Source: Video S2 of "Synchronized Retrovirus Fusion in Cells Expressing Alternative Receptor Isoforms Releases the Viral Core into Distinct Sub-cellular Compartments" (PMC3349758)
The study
The authors image single avian sarcoma and leukosis virus (ASLV) pseudoviruses in living monkey kidney CV-1 cells expressing one of two forms of the virus receptor, TVA950 (transmembrane) or TVA800 (GPI-anchored). This virus needs low pH to fuse. NH4Cl keeps endosomes neutral and holds internalised virus there; washing it out acidifies them.

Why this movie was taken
It follows a pseudovirus taken up by a CV-1/TVA950 cell during incubation in 70 mM NH4Cl at 37°C. Green is Gag-GFP, the viral content marker, also dimmed by acid; red is DiD, a membrane dye not sensitive to pH; overlap looks yellow. The diffuse green background is not identified. The cell is perfused with NH4Cl, then plain HBSS for 2 min, then NH4Cl again, as labelled at upper left. Single view; the upper-right inset appears to show its position in the full field. The colour bar is unexplained. Images were taken about every 1.5 s; playback 5 frames/s. Scale bar 2 µm.

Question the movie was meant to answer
How do the content and membrane signals of a single internalised virus behave as NH4Cl is removed and restored?

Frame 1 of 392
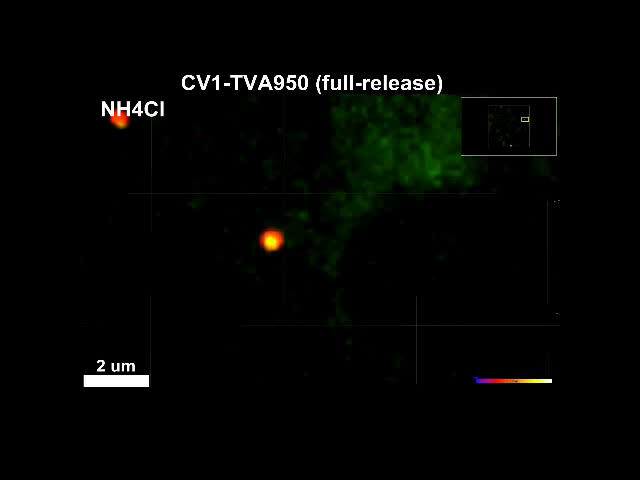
An ASLV pseudovirus is being held inside a CV-1 cell just short of fusion. Normally the viral Env protein binds TVA950 at the cell surface, and this binding primes Env. The cell then takes up the virus, and proton pumping acidifies the endosome, which triggers Env to merge the viral and endosomal membranes and open a pore to the cytosol. Here NH4Cl supplies ammonia, which enters endosomes and soaks up protons, so Env should lack its trigger.

The frame fits that arrest: the central particle carries strong Gag-GFP together with DiD in one compact spot, so its content is retained and not noticeably acid-quenched. A second particle, near the treatment label, also carries both, with relatively less Gag-GFP. Each spot is blurred by optics well beyond a virion's roughly 100 nm, so neither the endosome nor its membrane can be resolved. The diffuse haze nearby may be cellular autofluorescence, but this is a guess.

Washing out NH4Cl will let the endosome acidify. Gag-GFP could then fade because protons reach the virus interior or because content escapes through a pore. Restoring NH4Cl separates these: quenched GFP should brighten again, whereas GFP lost to the cytosol should not. DiD, insensitive to pH, keeps the particle traceable throughout.

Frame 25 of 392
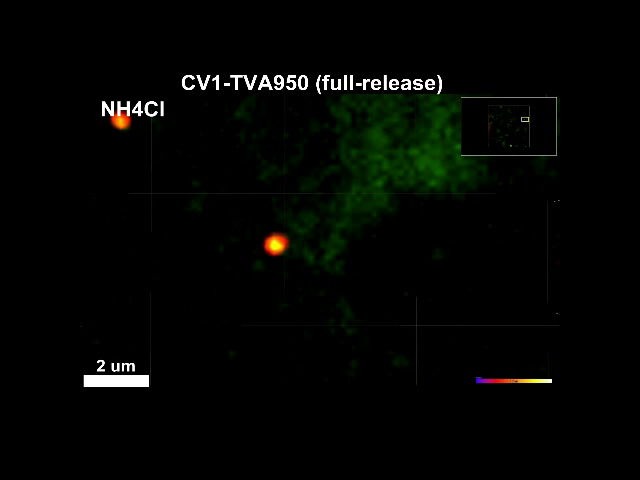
The virus remains arrested: over nine new images in NH4Cl, probably 14–20 s, the central particle keeps its Gag-GFP and DiD together in one compact spot, with no sustained loss of either. That fits an endosome still too neutral to trigger Env. It also gives a baseline, since bleaching over this span is too slight to see, so a sudden drop in Gag-GFP later would need another cause. The slight, variable offset between Gag-GFP and DiD is below optical resolution and does not show content leaving the membrane.

The particle creeps only about 0.2 µm, far slower than the roughly 1 µm/s of motor-driven runs known from other endosomes. Its endosome is probably tethered or confined in crowded cytoplasm; the second particle moves only about 0.03 µm, so drift of the cell or stage explains little of this. The second particle also keeps both labels, its Gag-GFP share varying only slightly.

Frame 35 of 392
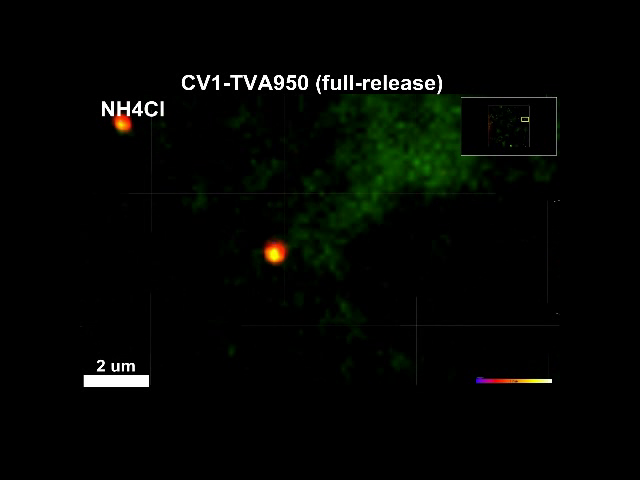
The virus is still held before fusion: NH4Cl remains in the perfusion, and the central particle keeps strong Gag-GFP and DiD together, so its content shows no sign of acid quenching or escape. Gag-GFP lies slightly to one side of the DiD centre by a varying amount. The second particle shows an offset in the same direction while hardly moving, so a small misregistration of the two channels is the likely cause, not a pore.

The endosome is not fully immobile, however. It carries both labels about 0.25 µm in small steps over only four new images, or 6–9 s, slightly more than its net shift over the whole earlier period. The second particle shifts roughly 0.1 µm in a similar direction, so some of this may be shared cell or stage drift, and the rest is probably local jostling or brief cytoskeletal pulling. The content and membrane labels travelling as one unit fits an intact virus inside its carrier.

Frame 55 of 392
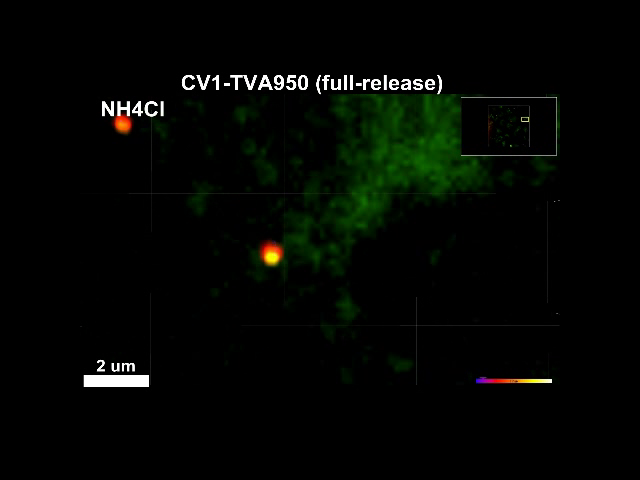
The virus still appears arrested before fusion, as expected while NH4Cl keeps its endosome from acidifying. The central particle retains bright Gag-GFP and DiD, with no sustained fall in Gag-GFP that would suggest quenching or escape of its content. Its carrier moves about 0.1 µm net, mostly as a slow creep, while the second particle hardly shifts. This small displacement is therefore probably the endosome's own local jostling rather than shared drift.

Gag-GFP stays on the same side of the DiD spot, and the second particle is offset the same way, so misregistration between channels remains the simplest explanation. An offset near 0.1 µm cannot show viral content separating from its membrane.

The second particle shows a modestly lower Gag-GFP share. A focus change or noise could explain this, so it is not evidence of fusion.

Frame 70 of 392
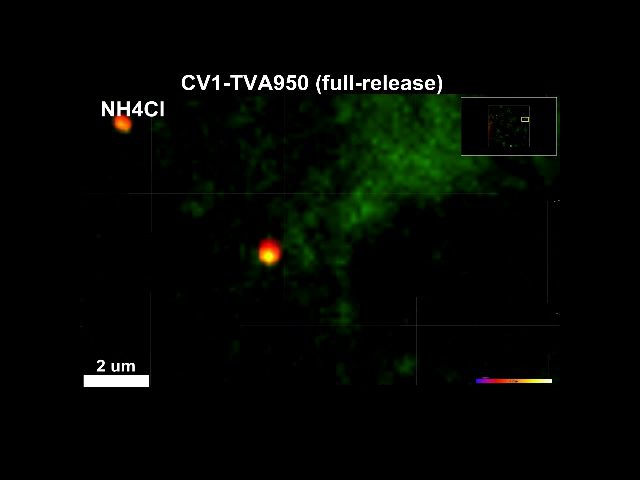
The virus stays arrested in its endosome, which NH4Cl is still expected to keep too neutral to trigger Env. The central particle keeps both labels in one compact spot and shifts only about 0.1 µm over six new images, roughly 10 s, so its carrier still appears confined.

The brightest Gag-GFP core looks slightly smaller in the later part of the interval, but the change is small and uneven, without the abrupt or sustained fall that acid quenching or content escape should produce. A slight focus change or modest bleaching is more likely. Gag-GFP remains off-centre on the same side of the DiD spot, though by a varying amount, still too little to indicate separation.

The second particle's Gag-GFP share is slightly higher again, so its earlier dip was probably fluctuation in focus or signal rather than bleaching, which would not reverse this way. Such fluctuations set the size a real response must exceed once NH4Cl is removed.

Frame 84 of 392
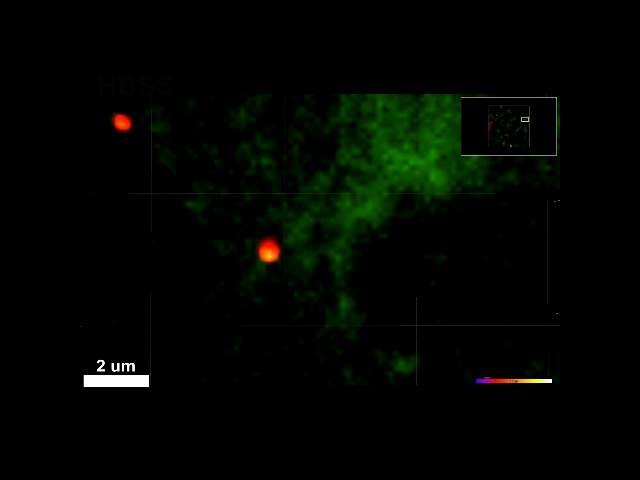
Both viruses are beginning to lose Gag-GFP signal as the perfusion switches to plain HBSS, most likely because their endosomes are acidifying. When NH4Cl is washed away, ammonia leaves the endosome and its departing ammonium leaves protons behind. In this protocol that release of protons drives the first acidification almost without the proton pump (PMC3739801). Protons then probably pass into the viral interior and quench GFP.

The two particles dim within an image or two of each other, each falling to about half of its earlier Gag-GFP in a few seconds. The central core is bright enough to saturate the display, which hides the start of its fall. DiD stays strong and compact in both and neither virus moves appreciably, so a focus change or loss of the particle is unlikely. Near-simultaneous dimming of separate particles favours a shared pH change over two independent pores, although partial content escape is not excluded. Dimming starts while the NH4Cl label is still shown, so the label lags the actual exchange.

Low pH should soon be supplying Env's trigger, but fusion itself is not yet shown.

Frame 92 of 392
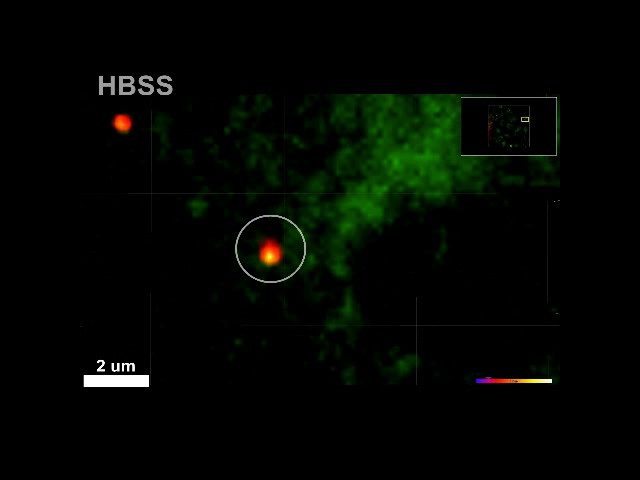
Both viruses still hold much of their Gag-GFP over the next four new images in plain HBSS, probably 6–9 s, so the dimming has not gone to completion. Each was weakest at the start, then partly recovered together to roughly two-thirds of its NH4Cl level, and the central one is lower again in the newest image. DiD stays strong in both, and neither carrier moves appreciably.

The shared partial recovery means that the deepest part of the first drop was probably a brief fluctuation in focus or signal on top of a smaller real loss. The two viruses therefore still follow much the same course, which fits one pH change reaching both endosomes. A pore to the cytosol could also raise pH inside a virus, but it would not be expected in two viruses at once, and the cytosol itself is acid-loaded just after NH4Cl leaves (PMC3739801). The retained content argues against complete escape of Gag-GFP from either virus, though not against a small pore.

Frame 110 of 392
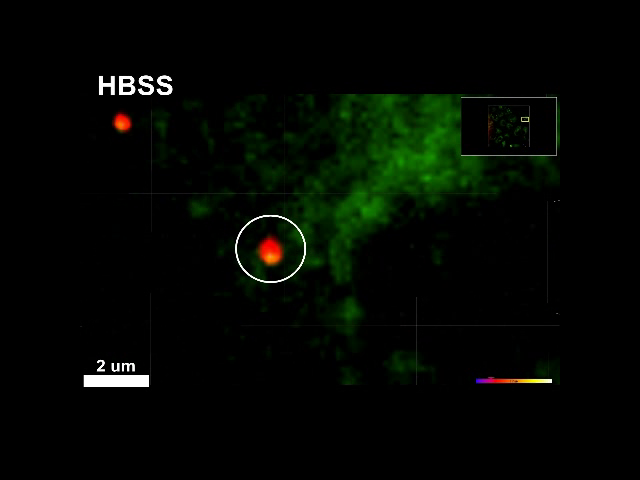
Both viruses are now losing Gag-GFP signal more persistently, probably because protons are accumulating inside them as their endosomes acidify in plain HBSS. Over seven new images, about 10–15 s, each fluctuates and ends near half of its NH4Cl level. DiD stays strong and compact and the carriers barely move, so defocus or loss of the particle is unlikely to explain the change.

GFP with a pKa near 6.15 keeps about 60% of its neutral brightness at pH 6.3, the threshold reported for ASLV fusion (PMC3739801). If the viral interior roughly follows its endosome, both endosomes may now be near the pH that triggers Env.

The central DiD spot has become slightly brighter and wider, by about 10–15%, whereas the neighbour's has not. DiD is not pH-sensitive, so lipid mixing that relieves dye crowding could do this, but so could a small focus change.

The gradual loss fits quenching behind an intact viral membrane, but slow escape of content through a small pore could look similar. Restoring NH4Cl remains the decisive test.

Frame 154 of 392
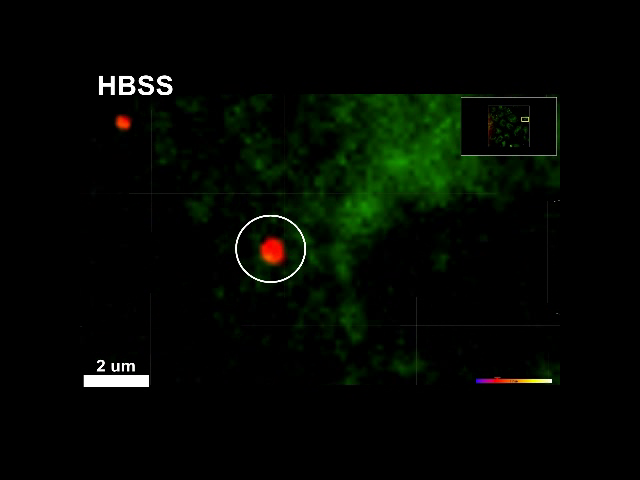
The central virus is now losing most of its remaining Gag-GFP signal, probably because its interior is becoming more acidic. Over 18 new images, about 27–40 s, Gag-GFP falls unevenly from nearly half to about a fifth of its NH4Cl level. DiD stays compact and has brightened to about 1.2 times its starting level, so defocus and DiD bleaching cannot explain the loss.

The second virus also keeps dimming, to somewhere near a third or two-fifths of its starting Gag-GFP. Its DiD has begun to fall as well, by about 30%, perhaps through bleaching or a shift in depth, so not all of its Gag-GFP loss is quenching. Measured against DiD, the central virus has now lost more Gag-GFP than its neighbour.

That gap could mean a more acidic endosome, or content already escaping through a pore. The rise in central DiD could likewise mean that viral membrane is mixing with the endosome, but neither sign is decisive. There is no clean step that would mark sudden release. If Gag-GFP is merely quenched, restoring NH4Cl should recover it.

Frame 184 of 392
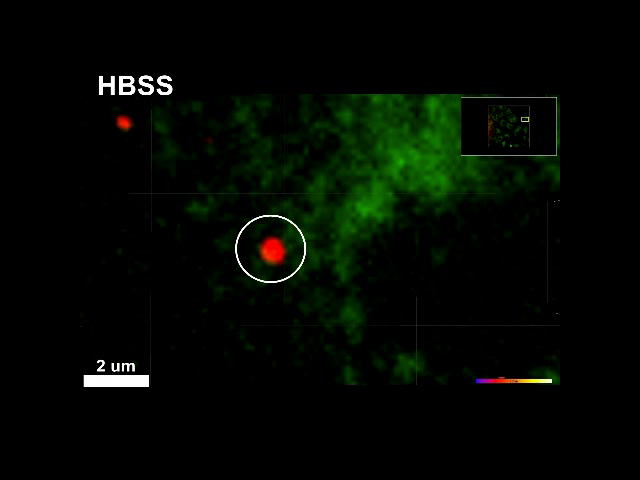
The central virus continues toward darkness, keeping perhaps a tenth of its Gag-GFP as a flickering trace at the edge of the spot, while DiD stays bright and compact. This takes 12 new images, about 18–26 s. The second virus fades more slowly to roughly a fifth to a third of its starting Gag-GFP, and its DiD is also weaker.

ASLV Env is triggered below about pH 6.3, and fusion in this protocol was seen from about 30 s after HBSS starts (PMC3739801). Quenching this deep implies an interior more acidic than that, if the viral pH follows the endosome, so the trigger is probably present in both. Neither virus shows a Gag-GFP rebound. That does not exclude a pore, because a content marker that leaves soon after the pore opens would have little left to brighten when the viral interior re-neutralises.

The central virus's steeper loss relative to DiD fits content release added to quenching, although a more acidic endosome would look the same. Both carriers stay almost fixed, so the viruses can still be followed when NH4Cl returns.

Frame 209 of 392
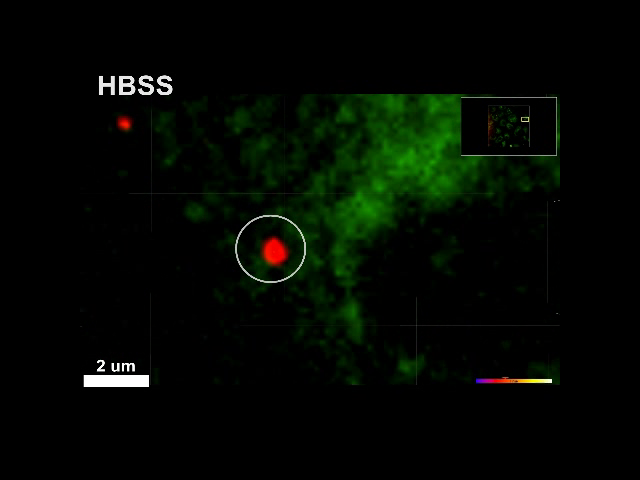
The central virus now shows essentially no Gag-GFP above the surrounding haze, either because its interior is strongly acidic or because its content has left. The faint trace at its edge fades over ten new images, about 15–22 s. DiD remains bright and compact, so the virus has not left focus. The strong DiD signal and the rising haze, perhaps autofluorescence, could still hide a weak Gag-GFP remnant.

The second virus keeps a trace of Gag-GFP, about 13% of its starting level. Because its DiD has halved too, its Gag-GFP per DiD is about a quarter of what it was, a loss that acid quenching alone could produce. The central virus has fallen further than that. Neither virus shows a Gag-GFP rebound, but released content would give none.

The HBSS label has been shown for about 51 new images, roughly 1.3–1.9 min, which is close to or somewhat under the stated 2 min.

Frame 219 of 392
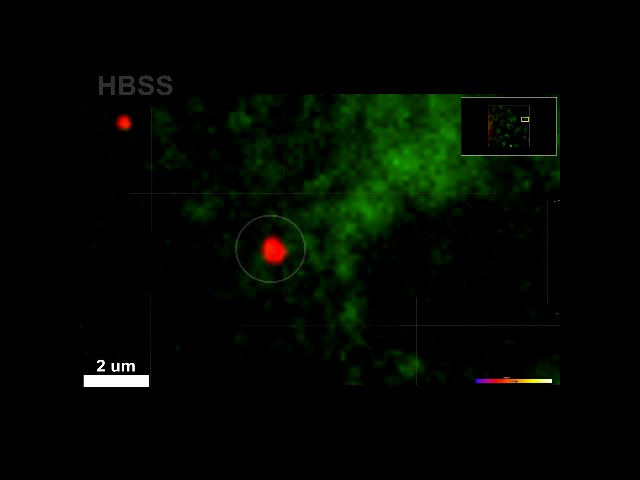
Both viruses remain dim in Gag-GFP as the HBSS period ends, so their endosomes are probably still acidic. The central virus shows compact DiD with no clear Gag-GFP. Its spot takes on a very slight Gag-GFP tint at times, but this is no larger than earlier flicker and is not yet a recovery. The second virus is likewise visible almost by DiD alone. Its DiD is somewhat brighter than in the previous image, yet still only about 65% of its NH4Cl level, so its weakening is a lasting trend with flicker on top.

Neither carrier moves appreciably. The HBSS label is fading, which suggests that NH4Cl is about to return, though the label may not match the exchange exactly. Ammonia should then enter the endosomes and take up protons within seconds to tens of seconds, as in other cells. Gag-GFP still enclosed in either virus should brighten, whereas content already released through a pore should not.

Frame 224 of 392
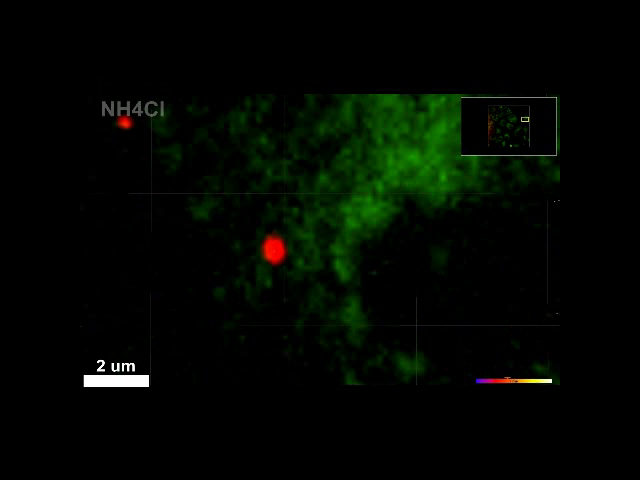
Neither virus has responded yet as NH4Cl returns. The central virus still shows compact DiD with no clear Gag-GFP, and the second shows almost only DiD, though the new NH4Cl label partly overlaps it. Either the solution has not yet reached the cell, or their interiors have not had time to lose their acidity. Ammonia must first cross the endosomal membrane and take up protons, and the viral interior must then re-equilibrate across its own membrane.

The diffuse haze is still as strong as late in HBSS, so detection in the Gag-GFP channel has not failed, and the compact DiD spots show that both viruses are in focus.

Only two new images fall in this interval, about 3–4 s. That is too short to count the lack of recovery as evidence that content has escaped. Quenching and release through a pore both remain possible.

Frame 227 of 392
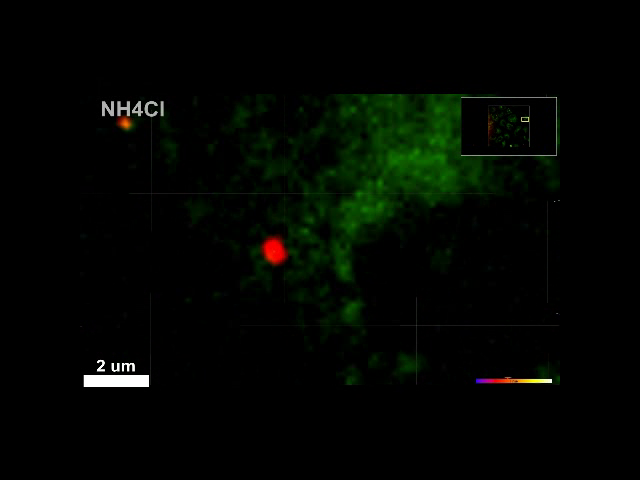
The second virus is regaining Gag-GFP as NH4Cl returns, which suggests that its content was only acid-quenched and is still inside. Ammonia has probably crossed the endosomal membrane and taken up protons, letting the viral interior become less acidic. Within a single new image, its Gag-GFP rises from about 14% to over half of its starting level. The diffuse haze loses about a quarter of its strength over the same step, so brighter detection does not explain the gain. This haze change is probably the cell itself responding to NH4Cl, perhaps through pH-sensitive autofluorescence, and marks the solution's arrival. A single image still needs confirmation, and a pore opening to the cytosol could also raise pH, though the timing favours ammonia.

The central virus still shows bright DiD without clear Gag-GFP. It may be slower, or it may have already lost its content through a pore. It dimmed alongside the second virus when NH4Cl left, so a much slower response now would be unexpected. If the second virus stays bright while the central one remains dark, content release becomes more likely.

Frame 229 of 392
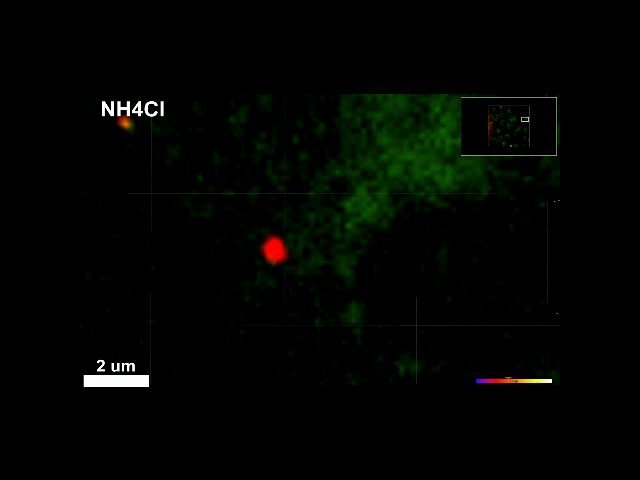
The second virus keeps its regained Gag-GFP in a new, independent image, so the recovery is no longer a one-image signal. Its content was probably still enclosed and only acid-quenched, and ammonia is now taking up protons in its endosome and, in turn, inside the virus. The diffuse haze drops further over the same step, to little more than half of its strength before the response began. Brighter detection in that channel is therefore an unlikely cause of the recovery, and the cell as a whole appears to be responding to NH4Cl.

The central virus still shows bright, compact DiD, with only a faint hint of Gag-GFP at its edge that is no larger than earlier flicker and is not yet a recovery. It dimmed within an image or two of the second virus, which gives no reason to expect a much slower return. Still, a more resistant endosome could delay it, and content loss through a pore remains possible. Only one new image separates these moments, so too little time has passed to decide.

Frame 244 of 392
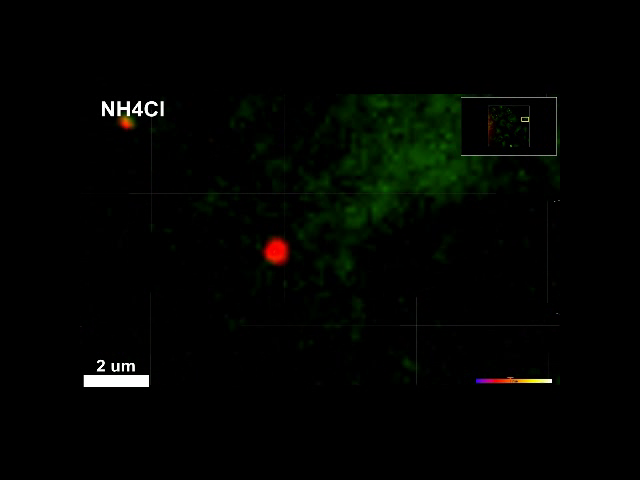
The two viruses still differ after six more images in NH4Cl, about 9–13 s. The second virus keeps its regained Gag-GFP, with one weaker stretch partway through. It has reached about 60% of its starting level while its DiD is near half, so relative to DiD the recovery looks complete. Its content is still inside and was mainly acid-quenched. This also shows that ammonia has reached this cell region and is neutralising at least that endosome.

The central virus still shows strong, compact DiD without clear Gag-GFP. A very faint Gag-GFP tint within its spot is at most about a tenth of the original, near the size of earlier flicker, so it is not yet a recovery.

A merely delayed recovery is becoming less convincing, since the two viruses began to dim together when NH4Cl left. Content loss through a pore gains weight, although the earlier gradual dimming gave no distinct moment of release. General bleaching is unlikely, because its neighbour recovered. Both carriers remain nearly stationary, so the same particles are being compared.

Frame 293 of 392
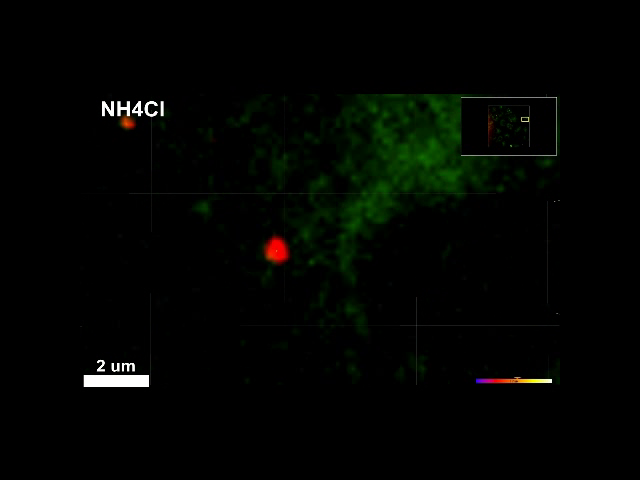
The central virus has still not regained its Gag-GFP after about 19 more images in NH4Cl, or 28–42 s, so release of content through a fusion pore is now more likely than slow recovery from quenching. Ammonia normally neutralises endosomes within a minute or so (known from other cells), and the neighbouring virus, sharing the same perfusion, recovered within seconds and keeps clear Gag-GFP, although its share varies and ends below its best. DiD in the central virus remains strong and compact, so the particle itself has not been lost.

A faint Gag-GFP tint recurs at one edge of the central spot and is slightly clearer in the newest image. At roughly 10–15% of the original it is close to earlier flicker, but could be a small retained fraction. In related ASLV pseudoviruses, about 15% of fusion events released their marker only partly (PMC3739801). An endosome unusually resistant to neutralisation also remains possible. With no visible moment of release, fusion is still an inference. Both carriers stay nearly stationary.

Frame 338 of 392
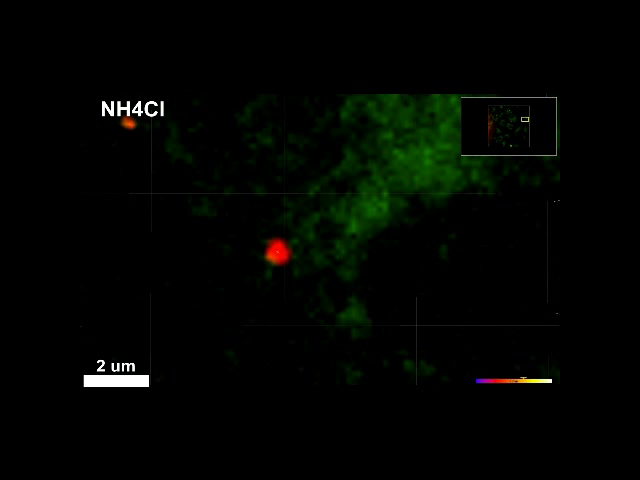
The central virus has still not recovered after 18 more images in NH4Cl, or 27–40 s, which further favours loss of its content through a fusion pore over delayed relief from quenching. A virus that passed protons slowly should brighten progressively, but the faint Gag-GFP tint at its edge comes and goes without steady growth, so it is flicker or a small unreleased fraction. Released Gag-GFP would dilute into the cytosol too thinly to see.

DiD stays strong and compact. This is compatible with fusion, because the dye would pass into the endosome's membrane and remain on that small carrier, as in other retrovirus fusion studies (PMC10510587).

The second virus keeps Gag-GFP with some fluctuation, so it has probably not fused, and NH4Cl should again deny its Env the acid trigger. Both carriers barely move. An endosome that stayed acidic despite NH4Cl is not excluded, and the moment of any release remains hidden within the earlier dimming.

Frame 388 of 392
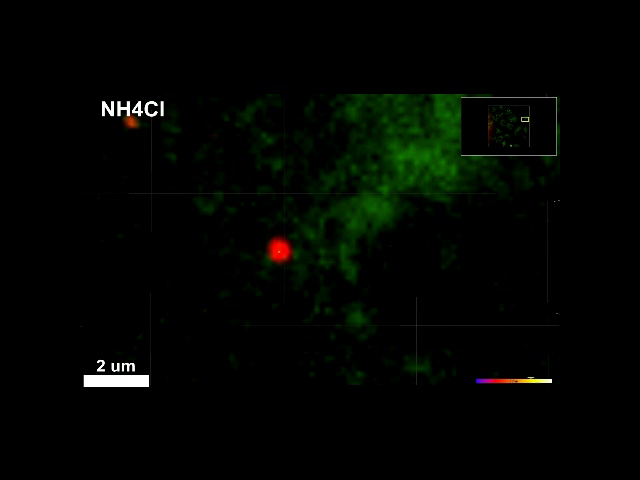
The central virus nears the end of the return to NH4Cl without regaining its Gag-GFP, so its content has most likely left through a fusion pore during the acid period. Over about 20 more images, or 30–44 s, the faint Gag-GFP tint at its edge wavers and is almost gone in the newest image, the opposite of a slow recovery. This also weakens the idea of a small retained fraction. DiD stays compact and bright, as expected if the viral membrane has merged into a small endosome that still holds the dye.

The second virus still carries both labels, though its whole spot is dimmer by the end, probably through bleaching or a depth shift. Its content was therefore quenched reversibly, with no sign of complete release. Both viruses met the same washout, yet apparently only one fused. Such unequal outcomes are common: with TVA950, only 9 of 45 pseudoviruses entering acidic endosomes fused in another study (PMC4065388). Env on the second may have been insufficiently primed or exposed to acid too briefly. The time of release remains unresolved, and a carrier resistant to neutralisation cannot be excluded.

